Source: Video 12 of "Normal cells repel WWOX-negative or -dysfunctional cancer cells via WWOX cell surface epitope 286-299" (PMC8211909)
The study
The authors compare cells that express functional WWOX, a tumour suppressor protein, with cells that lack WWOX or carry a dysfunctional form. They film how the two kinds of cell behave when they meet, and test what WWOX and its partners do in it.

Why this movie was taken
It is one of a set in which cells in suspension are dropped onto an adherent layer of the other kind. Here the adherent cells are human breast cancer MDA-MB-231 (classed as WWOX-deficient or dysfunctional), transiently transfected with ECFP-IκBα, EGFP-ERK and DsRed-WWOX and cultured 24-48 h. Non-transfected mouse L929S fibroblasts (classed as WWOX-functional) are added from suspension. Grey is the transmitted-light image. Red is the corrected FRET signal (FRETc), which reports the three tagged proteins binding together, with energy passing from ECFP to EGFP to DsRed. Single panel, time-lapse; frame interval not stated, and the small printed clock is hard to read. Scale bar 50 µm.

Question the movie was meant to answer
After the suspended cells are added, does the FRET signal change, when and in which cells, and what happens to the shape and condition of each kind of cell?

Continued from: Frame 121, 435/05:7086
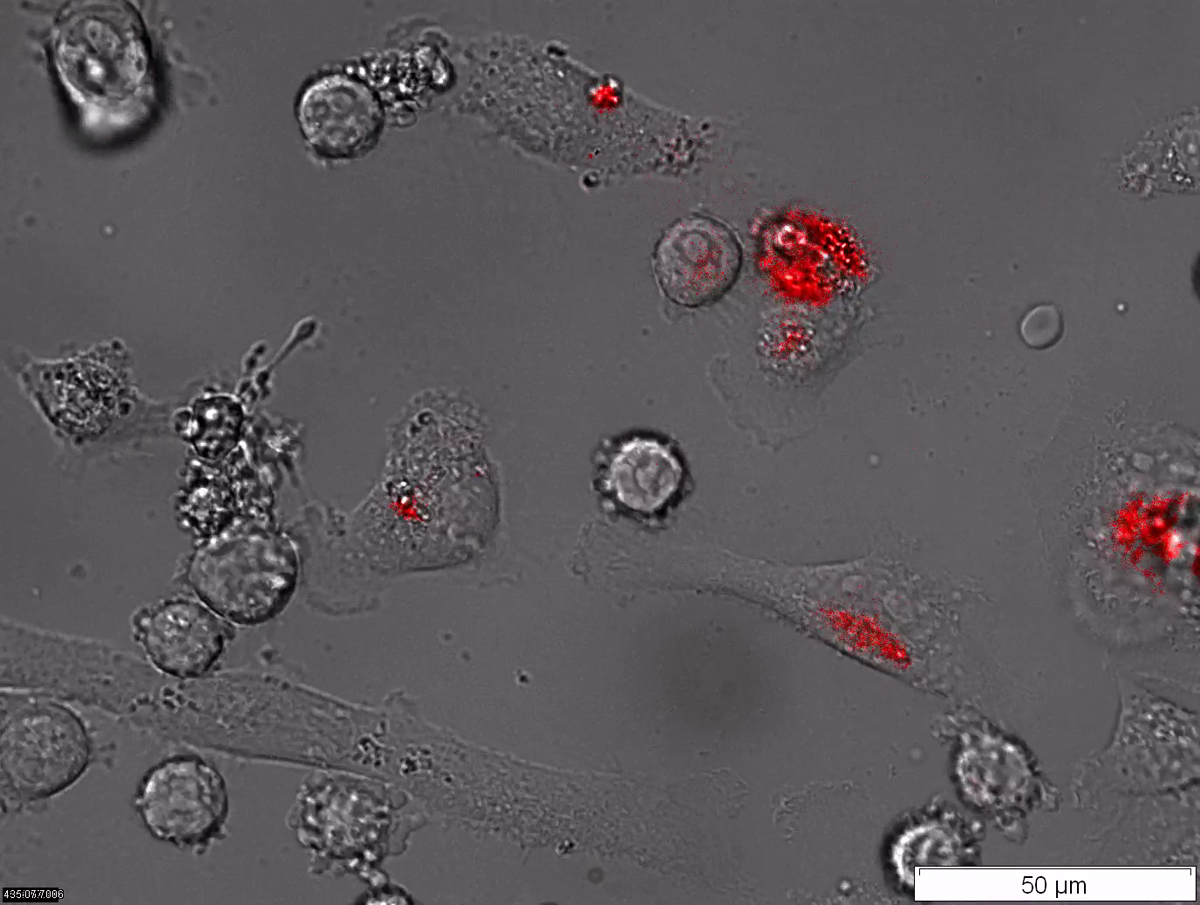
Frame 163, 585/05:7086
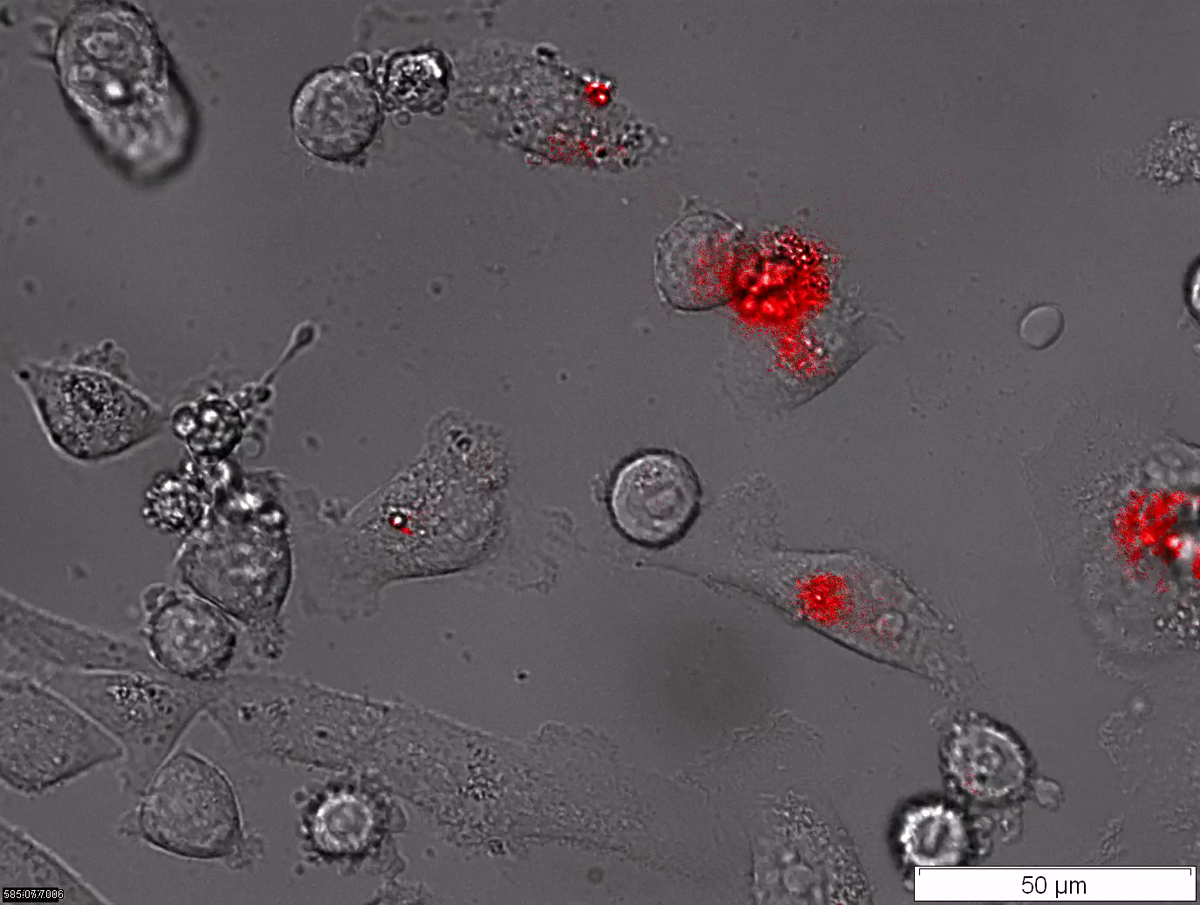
Complex assembly is concentrating near the nucleus and at one heterotypic contact, and some fibroblasts are finally spreading. The stellate cancer cell closes against its neighbouring fibroblast; its FRETc gathers into the shared side and extends down into its lamella. Faint signal now covers the fibroblast's facing side. Because that cell carries no tags, overlap by the stellate cell is likelier than assembly inside it, though material transfer cannot be excluded.

The horizontal cell's elongated patch compacts early beside the nucleus, toward a lamella that reaches the round fibroblast and later branches past it. Perhaps perinuclear organelles carrying complex are gathering there. The branched cell gains puncta along its lower edge while shortening.

At lower left, two round fibroblasts become angular or teardrop-shaped, so integrin adhesion probably now supports spreading; others stay round. The vacuolated cell re-extends into a smooth triangle, so its damage looks reversible. The fibroblast beside the apoptotic remains elongates against them, possibly beginning engulfment.

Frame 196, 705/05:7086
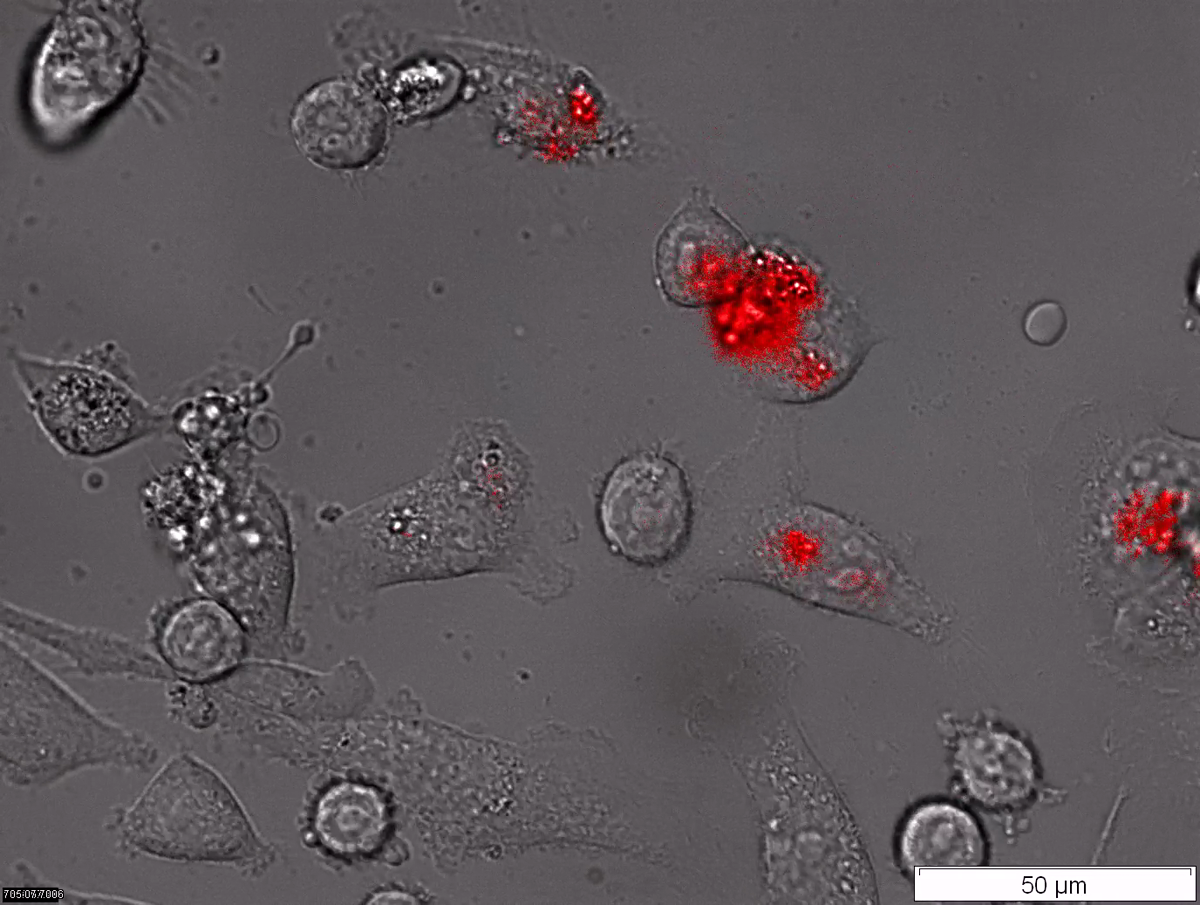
Complex assembly continues in the cancer cells that already showed it, while more fibroblasts adhere. The stellate cell's FRETc spreads down along its side next to the fibroblast, most strongly at the end, with a separate patch around granules in its rounding lamella. The fibroblast draws up a pointed tip, so the contact is being remodelled actively from both sides; signal over it still probably reflects overlap.

The horizontal cell keeps its perinuclear cluster and, later, gains a weaker patch around a ring-like body near or within the nucleus. Because this persists, some complex may lie at the nucleus, though nuclear import is only a guess. That cell fans out a thin lamella. The branched cell's FRETc enlarges as it shortens, so thickening may contribute.

The round fibroblast beside the horizontal cell becomes oval, and the lower-left one widens into a triangle, consistent with integrin-supported spreading. The fibroblast against the apoptotic remains gains bright vacuoles, making engulfment more plausible but unproven. No FRETc-positive cell dies.

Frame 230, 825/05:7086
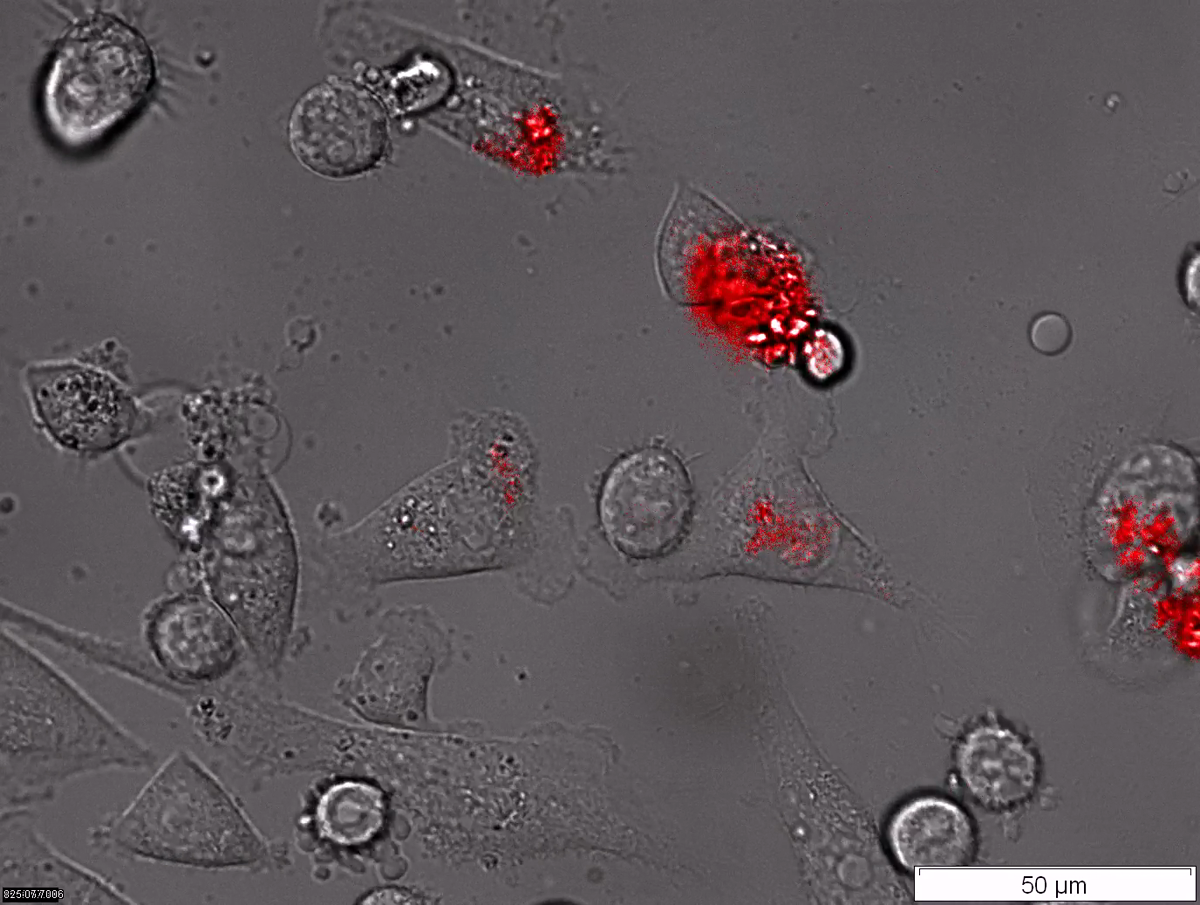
A cell carrying FRETc has now suffered sudden injury, so I must withdraw my view that FRETc marks cells that escape death. Early in the interval, the rounded lamella below the stellate cell's main mass collapses abruptly into a blebbed body, then within two more pictures condenses into a small refractile body that stays attached and keeps FRETc. The collapsing part bore its own weaker patch, while the much brighter main mass barely changes, so a separate thin cell under it may have died instead of the stellate cell. Cortical contraction and apoptosis-like death fit best. Signal preceded the collapse, and contact with the fibroblast persisted, but neither is shown to be the cause. The adjoining fibroblast keeps its pointed shape.

The older FRETc-negative apoptotic remains also change: a clear bleb on them inflates into a thin-walled sac roughly 20 µm across, as expected when a dead cell's membrane loses cortical support in secondary lysis.

Elsewhere, FRETc and health still coexist. The horizontal cell extends a broad lamella toward the collapsed body while its FRETc cluster loosens around the nucleus. The right-edge cell gains a second patch, and the branched cell's puncta merge without shortening. An FRETc-negative cell at lower left withdraws its tail and spreads a fan-shaped front.

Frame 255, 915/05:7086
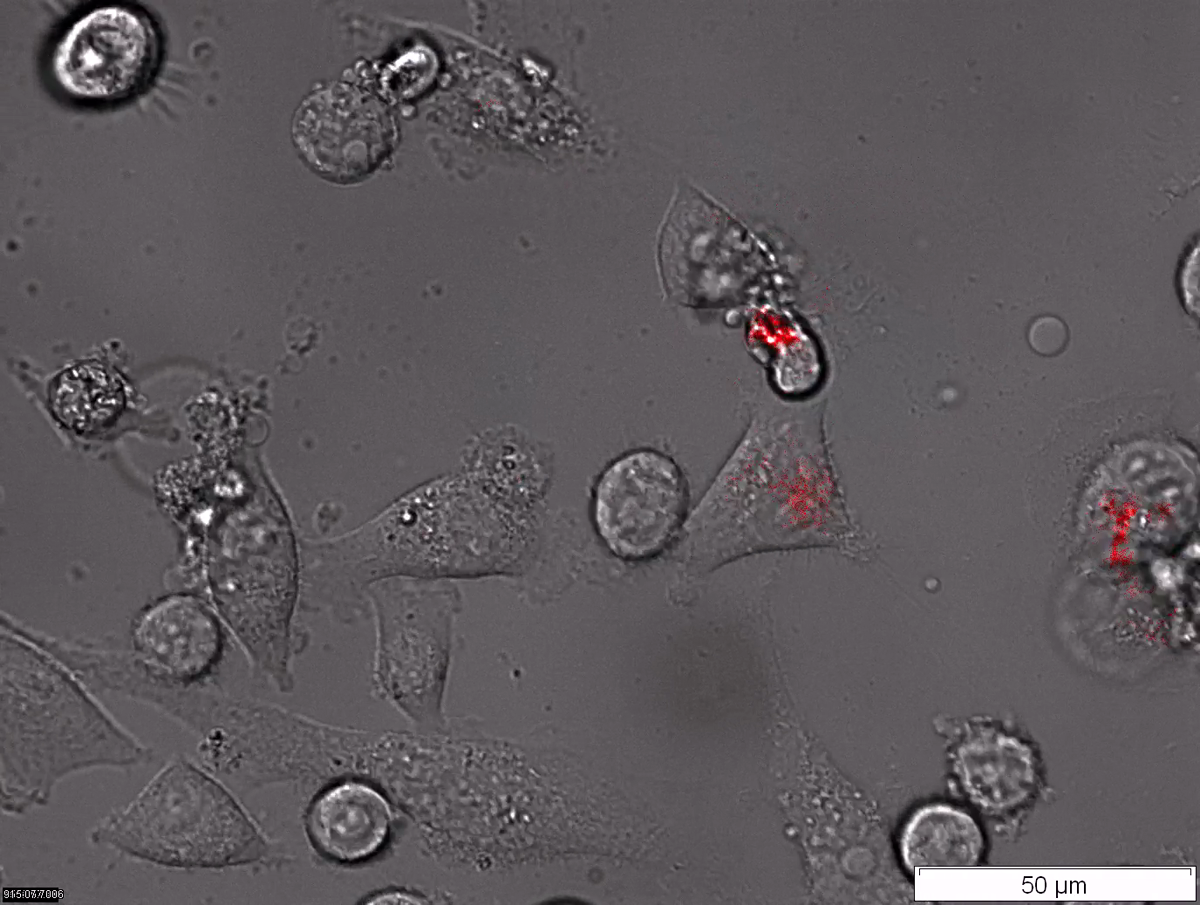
Detectable FRETc collapses at the end of this interval, after staying strong almost throughout. It vanishes from the stellate cell's main area, the branched cell and the spindle cell within the last step, falls in the right-edge cell, and fades modestly in the horizontal cell. Such synchrony in separated cells probably reflects focus, detection or correction, though shared stress disrupting the complex cannot be excluded. The lost signal also spilled past the cell margin, so I earlier over-read it as filling the stellate cell and its contact with the pointed fibroblast. That area now shows rounded vacuoles and granules.

The dying body beside it enlarges progressively by bleb growth into two refractile lobes, keeping FRETc near its neck, consistent with continuing apoptosis-like disassembly. The FRETc-negative vacuolated cell rounds late, leaving thin retraction fibres, so its recovery was not durable. Meanwhile the horizontal cell draws in its tail and remains spread, and the small fan-shaped cell elongates to meet the spindle cell. The oval fibroblast loses spikes without spreading.

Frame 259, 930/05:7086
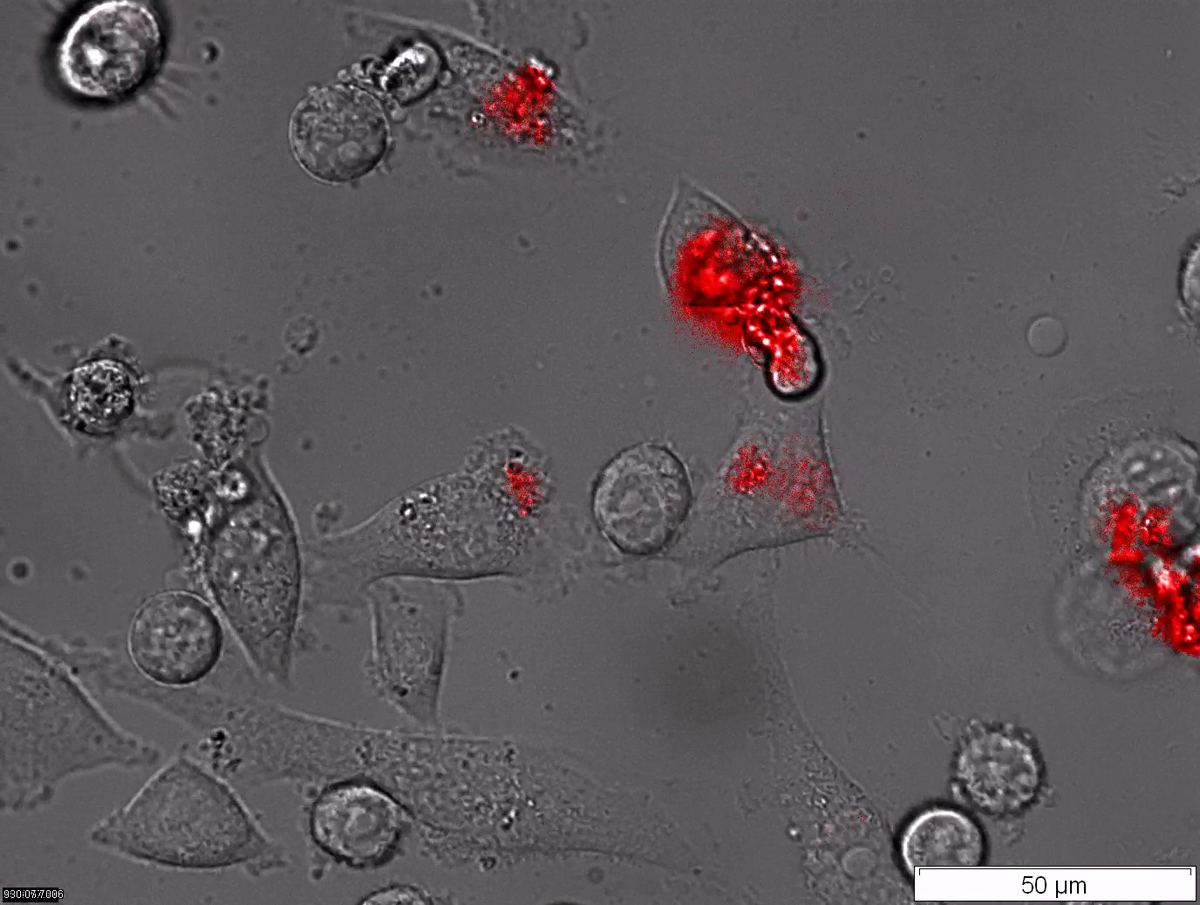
The WWOX–IκBα–ERK complex had probably not been lost. FRETc returns in a single step to the stellate area, the branched cell and the spindle cell, and strengthens in the right-edge and horizontal cells, while their shapes hardly change. Separated cells are unlikely to dismantle and rebuild a complex in unison, so I now set aside shared stress: the dip was most likely focus or correction, and fibroblast halos also shift slightly here.

The signal returns to its earlier sites, which supports lasting local pools in these cells. In the horizontal cell, a compact cluster lies on the side toward the oval fibroblast, beside a diffuse patch over the nuclear region, so complex may sit on perinuclear organelles. FRETc again spills beyond the pointed cell's edge, so its exact cell of origin remains uncertain.

The dying body keeps its two lobes, with FRETc now reaching into the lower one. The vacuolated, FRETc-negative cell stays rounded on its retraction fibres, without recovery. The oval fibroblast remains unspread.

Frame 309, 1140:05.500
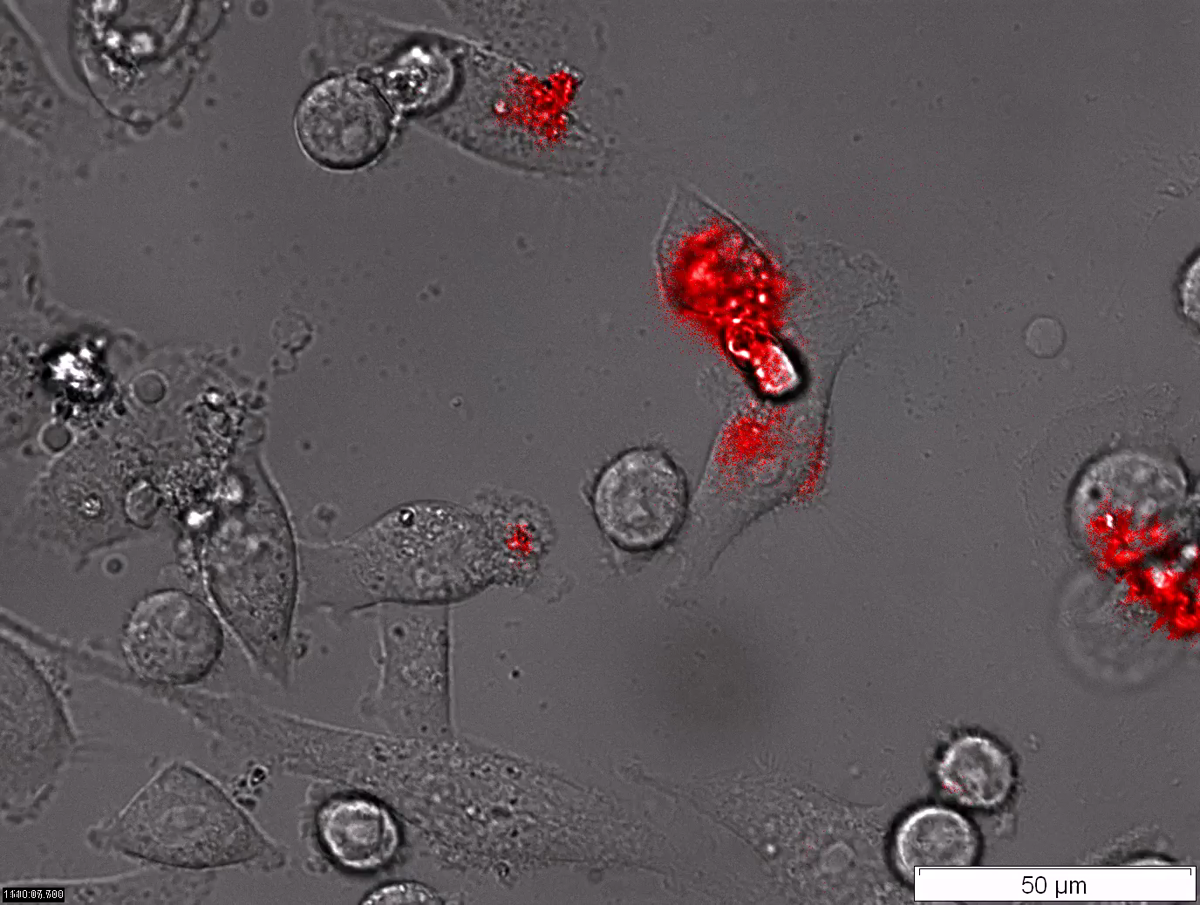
Local FRETc pools persist in the cancer cells that already had them, while injury again progresses in a cell without detectable complex. The rounded, vacuolated cell stays compact for most of the interval, then balloons one clear bleb about 14 µm wide with smaller ones below and collapses into a refractile clump, so its injury has probably become fatal. A flat, granular cell enters from the edge late and reaches the remains; it could be clearing them, but no uptake is visible.

The horizontal cell repolarizes, spreading a broad lamella past the two-lobed dying body. Its FRETc cluster shifts toward that body and loosens, while the second patch narrows into a strip along the opposite margin, so I no longer read that patch as nuclear. The spindle cell thickens as its puncta shrink, which argues against thickness alone raising FRETc. The dying body shortens late but keeps its signal.

The large upper-left cell, long anchored by retraction fibres, ruffles and flattens progressively, consistent with integrin-supported spreading. At about 25 µm across and attached from the start, it is more likely a cancer cell than a fibroblast. The oval fibroblast stays round.

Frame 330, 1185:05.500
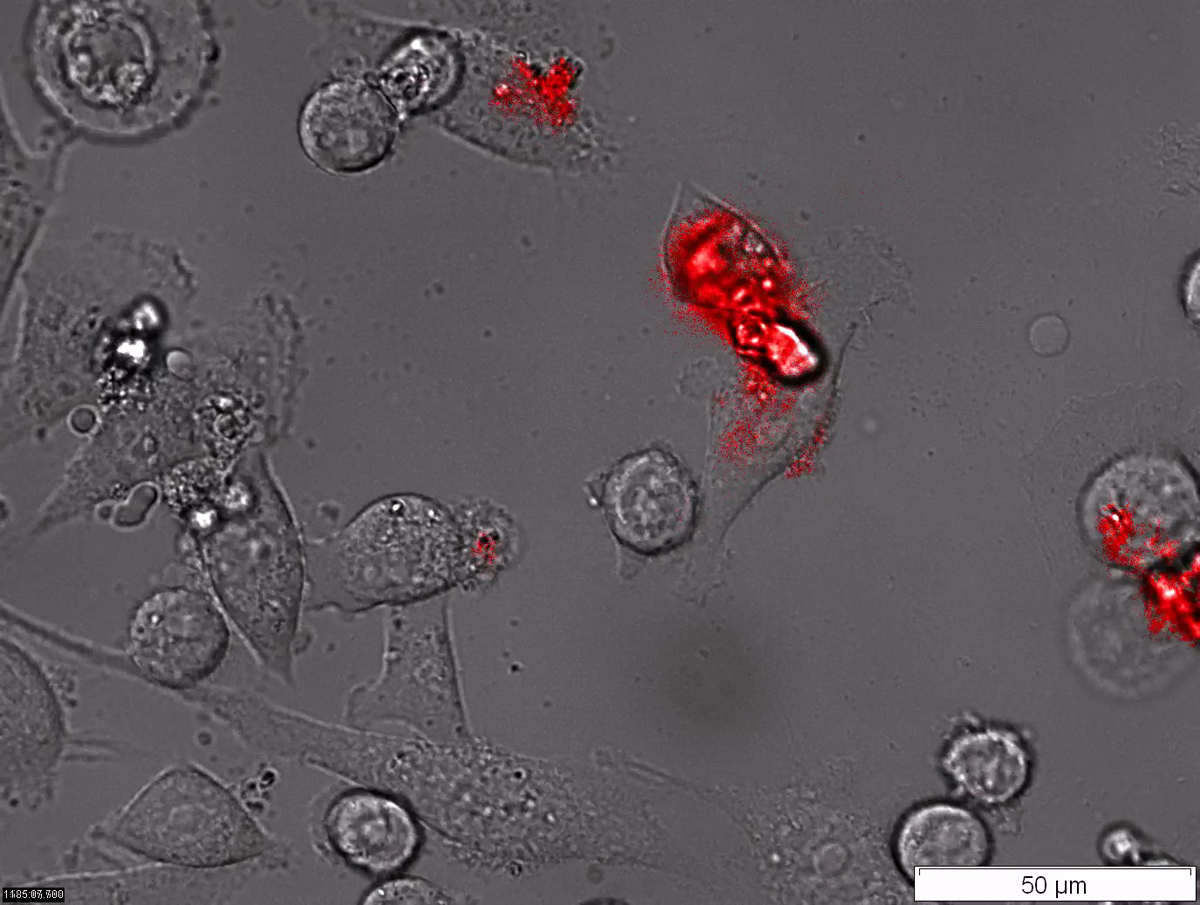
The complex pools are now diverging between cells, beneath a shared brief dip. Late in the interval FRETc drops together in the stellate, branched, right-edge and spindle cells for one picture, which looks like detection or correction; by the next picture the stellate area and branched cell are brighter than before, and the spindle cell's puncta have returned. The horizontal cell differs: its cluster weakens over several pictures before the dip and does not recover, so disassembly or redistribution is plausible there, although bleaching or focus could contribute. The right-edge cell also stays lower. The horizontal cell keeps its ruffled lamella, so losing signal does not mean losing health. The spindle cell draws in its front and rounds as its puncta end weaker, again separating thickness from FRETc.

The flat, granular cell spreads a broad lamella around the FRETc-negative remains, which separate into round bright lobes and shift inward over it. This makes clearance likelier, but the lobes could still lie on top.

The oval fibroblast roughens and sends short protrusions where the horizontal cell's tail meets it, without spreading. The large vacuolated cell at the upper left loses its pointed end and becomes a disc with a thin rim, probably by remodelling its adhesions.

